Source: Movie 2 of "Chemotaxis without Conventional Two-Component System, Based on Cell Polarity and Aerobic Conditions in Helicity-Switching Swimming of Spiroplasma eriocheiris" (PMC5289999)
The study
The authors study swimming, responses to chemicals, the genome and internal cell structures of S. eriocheiris, a wall-less helical bacterium that infects the Chinese mitten crab. Cells are about 2 to 10 µm long and swim without flagella in viscous media.

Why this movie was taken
It is part of the basic description of cell shape and swimming. Type-strain cells, with no mutation or label described, were cultured in aerobic conditions and suspended in PSF buffer (sodium phosphate, sorbitol, fructose) with 0.6% methylcellulose, which makes the medium viscous. No attractant is mentioned. Single panel; the cell appears bright on a dark background. The optical mode is not stated for this movie (dark-field is stated for two others); there is no fluorescent marker, so brightness does not report a specific molecule. Image width 9 µm. Played in real time; the frame interval is not given, no clock is printed, and about half of the 90 frames are repeats.

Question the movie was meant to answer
What is the shape of a swimming cell, are its two ends alike, and how does its movement relate to its shape?

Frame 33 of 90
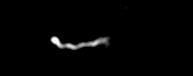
This is a single *Spiroplasma eriocheiris* cell, a bacterium with no peptidoglycan wall and no flagella. Work on spiroplasmas indicates that an internal ribbon running along the cell, containing fibril protein and bacterial actin homologues (MreBs), holds the flexible membrane tube in a helix. In the usual model, a stretch of helix switches handedness, and the kink between left- and right-handed parts travels down the body. The segments rotate as it passes and push against the viscous medium, here thickened with methylcellulose (PMC8432965). With no attractant mentioned, the movie tests basic swimming: whether the two ends differ, and how shape changes accompany displacement.

At this moment the cell spans about 2.7 µm and is bent unevenly, with shallow waves roughly 0.6 µm apart, as expected of a helix seen from the side. The sharper bend beside the bright end could be a kink, but one projected image cannot show handedness or whether that bend is travelling. The ends look unlike: one is a compact, bright knob, while the other is dimmer. Up to now the cell has swum about 1.6 µm with the dim end in front. The knob may be a rounded pole or a coil seen end-on. The dim end's forked look is not a branched pole: its lower prong is a faint strand that already lay at this spot before the cell reached it.

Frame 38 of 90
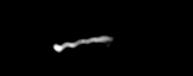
The cell is turning its bright end across the body axis, which probably reflects rotation of the helical body. The terminal segment first holds its sharp angle, then swings through roughly 0.3–0.35 µm, fastest at the end, and the bowed body becomes straighter. Over the same interval, the nearest crest and trough draw closer to that end by about 0.15–0.25 µm. Rolling of a rigid helix would look like this, but so would a bend travelling toward the bright end, and handedness is still hidden in projection.

The cell as a whole shifts only about 0.15 µm toward its dim end, with its length nearly unchanged. That small step keeps the earlier heading and fits rearward waves pushing the dim end forward.

The knob changes outline as it swings, so the bright end is probably a terminal bend or coil viewed from changing angles rather than a rigid bulb. The faint strand beside the leading end stays where it was and now shows as a separate spot, confirming that it is not part of the pole.

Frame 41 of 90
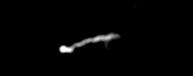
The cell is still swimming with its dim end forward. Both ends advance about 0.3 µm while its length stays near 2.7–2.8 µm, so this is displacement, not stretching. Waves pass backward along the rear of the body: the trough nearest the bright end slips about 0.15 µm rearward against the background and about 0.45 µm relative to the moving cell. The nearest crest merges into the bright end, and the trough behind it becomes part of an elongated, angled terminal segment. This backward passage with slip fits a helix pushing on viscous fluid. The mid-body waves are too shallow here to follow with confidence. A kink travelling from the leading end is the usual spiroplasma explanation, but rotation of the whole helix could also carry waves backward, and handedness remains unseen.

The bright end, which trails, changes outline as bends arrive, supporting a flexible coil rather than a fixed bulb. The faint strand stays at its original place in the medium and now lies about 0.5 µm behind the front, because the leading end has moved past it.

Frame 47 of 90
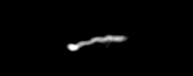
The cell keeps swimming with its dimmer end in front, moving about 0.4 µm at nearly constant length, but the two ends advance out of step. The trailing segment first hinges until it hangs almost at right angles to the body, bringing the rear boundary forward. It then swings back towards the body axis while that boundary stays nearly still and the front advances in small, uneven steps. Some of the rear end's early advance is therefore folding or rotation rather than propulsion.

Later, mid-body crests slip about 0.2 µm rearward against the medium, again fitting helical thrust. A handedness switch reaching the rear could produce the hinge and recovery, but so could a bent terminal segment turning with the body; this view cannot separate them.

The bright end goes from a hanging hook to a compact knob and then an oblong, so much of its roundness depends on how the terminal segment is turned, although it stays the brightest part of the cell. The faint strand stays nearly fixed while the cell slides past.

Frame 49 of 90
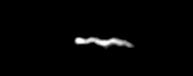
The cell keeps swimming dim end first. The front advances about 0.3 µm and the rear slightly more, in two similar steps at nearly constant length, so this time the rear keeps pace. The shape change runs mainly front to back: the leading third bends sideways first, then a deep mid-body trough forms while the trailing end makes most of its opposite sideways swing. The body axis tilts by about 14° in the process. The crest behind mid-body slips about 0.15 µm rearward against the medium, and the next one merges into the bright end, again fitting helical thrust. This order suits a kink started at the leading tip, probably by a switch in ribbon handedness. In *S. citri* each kink that passes reorients the body as it propels it (PMC6244147). A bent helix rolling remains possible.

The bright end briefly narrows to a slanted rod, and the trough becomes nearly as bright, so part of the knob's look comes from viewing angle or focus. The strand stays put as the trough meets it, so the cell is probably crossing or touching it.

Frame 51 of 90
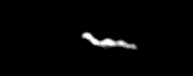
The cell keeps swimming with its tapered, dimmer end first, with bends still running backward along the body. The crest just ahead of mid-body slips about 0.3 µm rearward against the medium, and the shoulder ahead of it sharpens into a separate crest and slips about 0.1 µm. A new small bend then shows at the leading tip, supporting bends that start there and travel back, probably as successive ribbon-handedness switches. A turning helix could also show new crests at its front.

The rear advances about 0.3–0.35 µm but the front only 0.2 µm, so the cell's span falls to about 2.55 µm. Some of that rear advance is bending rather than propulsion: as the rearmost crest merges into the bright end, the trailing segment swings about 0.2 µm sideways, mostly in the second step.

The bright end goes from a round knob to a slanted, curved rod, so roundness probably marks a segment seen partly end-on. The faint strand again stays put as the body slides past.

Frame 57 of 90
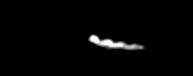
The cell swims tapered end first in a burst, then nearly stops. Both ends advance about 0.3 µm at almost constant span, mostly in the first half of the interval. The body crests stay within about 0.1 µm of the same places in the medium, so the cell threads forward through its own bends with much less slip than before. The methylcellulose network may give the helix better purchase here, though fast waves sampled too sparsely could also look still.

The small bend first seen at the leading tip now lies about 0.4 µm behind it, as the tip has moved past while the bend stayed nearly in place. This fits bends made at the front passing back along the body, but a turning helix remains possible.

At the rear, the slanted terminal rod shortens and swings toward the axis into a round knob, again as expected of a coil turned end-on. During the near-stop, the leading tip still swings sideways about 0.15 µm and rebends, so shape change there does not always bring displacement.

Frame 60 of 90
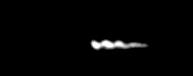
The cell makes little headway and mostly reorients: the trailing segment swings about 0.25 µm across the axis, mainly in the last two steps, while the leading tip moves about 0.1 µm the opposite way. The mid-body stays near its original line, so the cell pivots around it and its axis, tilted by about 10°, comes almost level. A bowed helix turning about its length could do this. So could a bend leaving at the rear, since the terminal segment also changes shape.

The two crests nearest mid-body drift rearward by about 0.1–0.15 µm against the medium, while the ends advance only about 0.1–0.15 µm. Slip has therefore returned, so the good purchase seen just before was brief. The small crest behind the leading tip keeps its place in the medium, and the tip has moved on to about 0.5 µm ahead of it.

At the rear, the round knob becomes a hooked segment with its own trough, again fitting a curved terminal coil seen from changing angles.

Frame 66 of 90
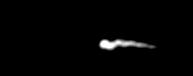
The cell resumes swimming tapered end first, and its fastest advance comes when bends pass rearward. At first the two mid-body crests travel up to 0.2 µm forward almost in step with both ends, with little relative wave motion; sideways bending of the leading third, drift or undersampled fast waves could explain this. In the last two steps the crests reverse, slipping about 0.15–0.2 µm rearward against the medium as the front gains about 0.15 µm, all in the final step. This pairing again fits helical thrust, whether from a travelling handedness switch or a turning helix.

The leading third first straightens and tilts, and the small crest behind the tip fades, so not every bend near the front clearly travels the full body. A low crest later emerges well behind the tip, possibly a new bend arriving from the front.

At the rear, the hooked segment's trough fills as the next crest runs into it, then the pair becomes a round knob. The rear edge jumps about 0.2 µm, somewhat more than the front's step, so part of that jump is folding or rotation. The knob therefore re-forms from arriving body coils, further evidence that its roundness is not a fixed pole shape.

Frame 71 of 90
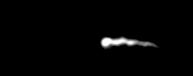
The cell sends one clear bend wave rearward along its body but gains little ground from it. The crest near mid-body slips about 0.5 µm rearward against the medium, fastest midway, then almost halts. The front advances only about 0.1 µm. The timing again fits helical thrust, and the mismatch shows how much the waves slip through the methylcellulose here.

The crest behind it runs into the bright rear end. As it arrives, the terminal segment swings until it hangs nearly at right angles to the body, then returns to the axis as a round knob. This order suits a travelling bend leaving at the rear, probably a handedness switch, though a turning bent helix remains possible. The rear edge does not advance during the recovery, so that part is reorientation, not propulsion.

At the front, the tip bends sideways and a low crest appears about 0.4 µm behind it, probably the next bend starting.

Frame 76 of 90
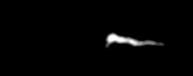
The cell stalls, then resumes swimming tapered end first as bends pass rearward. During the stall the body shows several crests about 0.65–0.7 µm apart while both ends stay within about 0.05 µm, so having a wavy shape is not enough for headway. In the next step the crests ahead of mid-body slip about 0.2 µm rearward as the front gains about 0.2 µm, again fitting helical thrust by a travelling handedness switch or a turning helix.

In the last step the front gains only about 0.1 µm, while the rear moves about 0.15 µm forward and 0.1 µm sideways and the body tilts and smooths, so headway is mixed with reorientation.

The faint strand becomes clear again beside the knob as the rear moves off. It holds its place while the knob advances about 0.25 µm, and it is where it lay before the cell arrived. It is therefore not a thin trailing pole of this cell, which has now swum nearly its whole length past the strand.

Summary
This *Spiroplasma eriocheiris* cell swims without flagella by bending its wall-less helical body against viscous medium. In spiroplasmas generally, an internal ribbon of fibril and MreB proteins is thought to drive this, with handedness switches travelling along the body from the tapered front (PMC8432965). Between frames 33 and 76 the cell advanced about 2.5 µm, roughly one body length, while its span stayed near 2.5–2.8 µm, so it moved rather than stretched. The dimmer end led from the first frame and there was no sustained reversal; the cell slipped back only about 0.1 µm as it stalled near frames 80–84. From 33 to 38 it mainly turned, then swam on. Bends slipped rearward in bouts, notably 47–51, when the body axis also swung from about 10° to −11°. Around 51–57 the crests nearly held their places while the cell threaded forward; by 57–60 it mostly pivoted. At 66–71 a crest slipped about 0.5 µm for only 0.1 µm of headway, and at 71–76 the cell stalled, then resumed. Headway was therefore intermittent, and purchase on the medium varied. Projection hides handedness, so travelling kinks and whole-helix rotation remain unseparated.

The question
The movie answers partly. The cell is a flexible, irregular helix seen from the side, with waves about 0.6–0.7 µm apart. Its ends look unlike: the leading end is dimmer and usually tapered (51, 66, 76), though blunt at 47, whereas the trailing end is bright and often knob-like. The knob becomes a hook at 43 and a slanted rod at 51, so it is probably coiled or seen partly end-on; a thicker pole is not proven. Rearward bends accompany several advances (38–41, 49–51, 74–76), supporting helical thrust, but bending at 57–60 and 66–71 brings little headway. The movie does not show whether handedness switches, or what structures the two ends contain.

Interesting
1. The cell keeps its dimmer, usually tapered end in front throughout. This could mean that bends start at a built-in leading pole; in *S. eriocheiris* the ribbon is reported to bind a rod-like "dumbbell" at the tapered end (PMC8432965). Confidence is moderate, from one cell. Track many cells, then label fibril or MreB and ask whether bends always start at the dumbbell pole.

2. Headway per bend varies greatly: crests almost hold at 51–57 but slip strongly at 66–71. Bouts of slip separated by quiet periods would fit the passage of separate kinks, which in *S. citri* propel and reorient the cell in short bursts (PMC6244147). Local methylcellulose structure, nearby surfaces or changing body geometry could alter purchase. Confidence is moderate for the variation, low for the cause, because fast waves may be undersampled. Use high-speed three-dimensional imaging with tracer beads across several viscosities.

3. The faint strand beside the cell lies at the same place before the cell arrives, while it passes, and after it has left (frames 1–22 and 78–90). It is therefore an outside object and not part of either pole. Whether the cell touches it is uncertain. Image adjacent focal planes, then test whether engineered fibres change bending or speed.

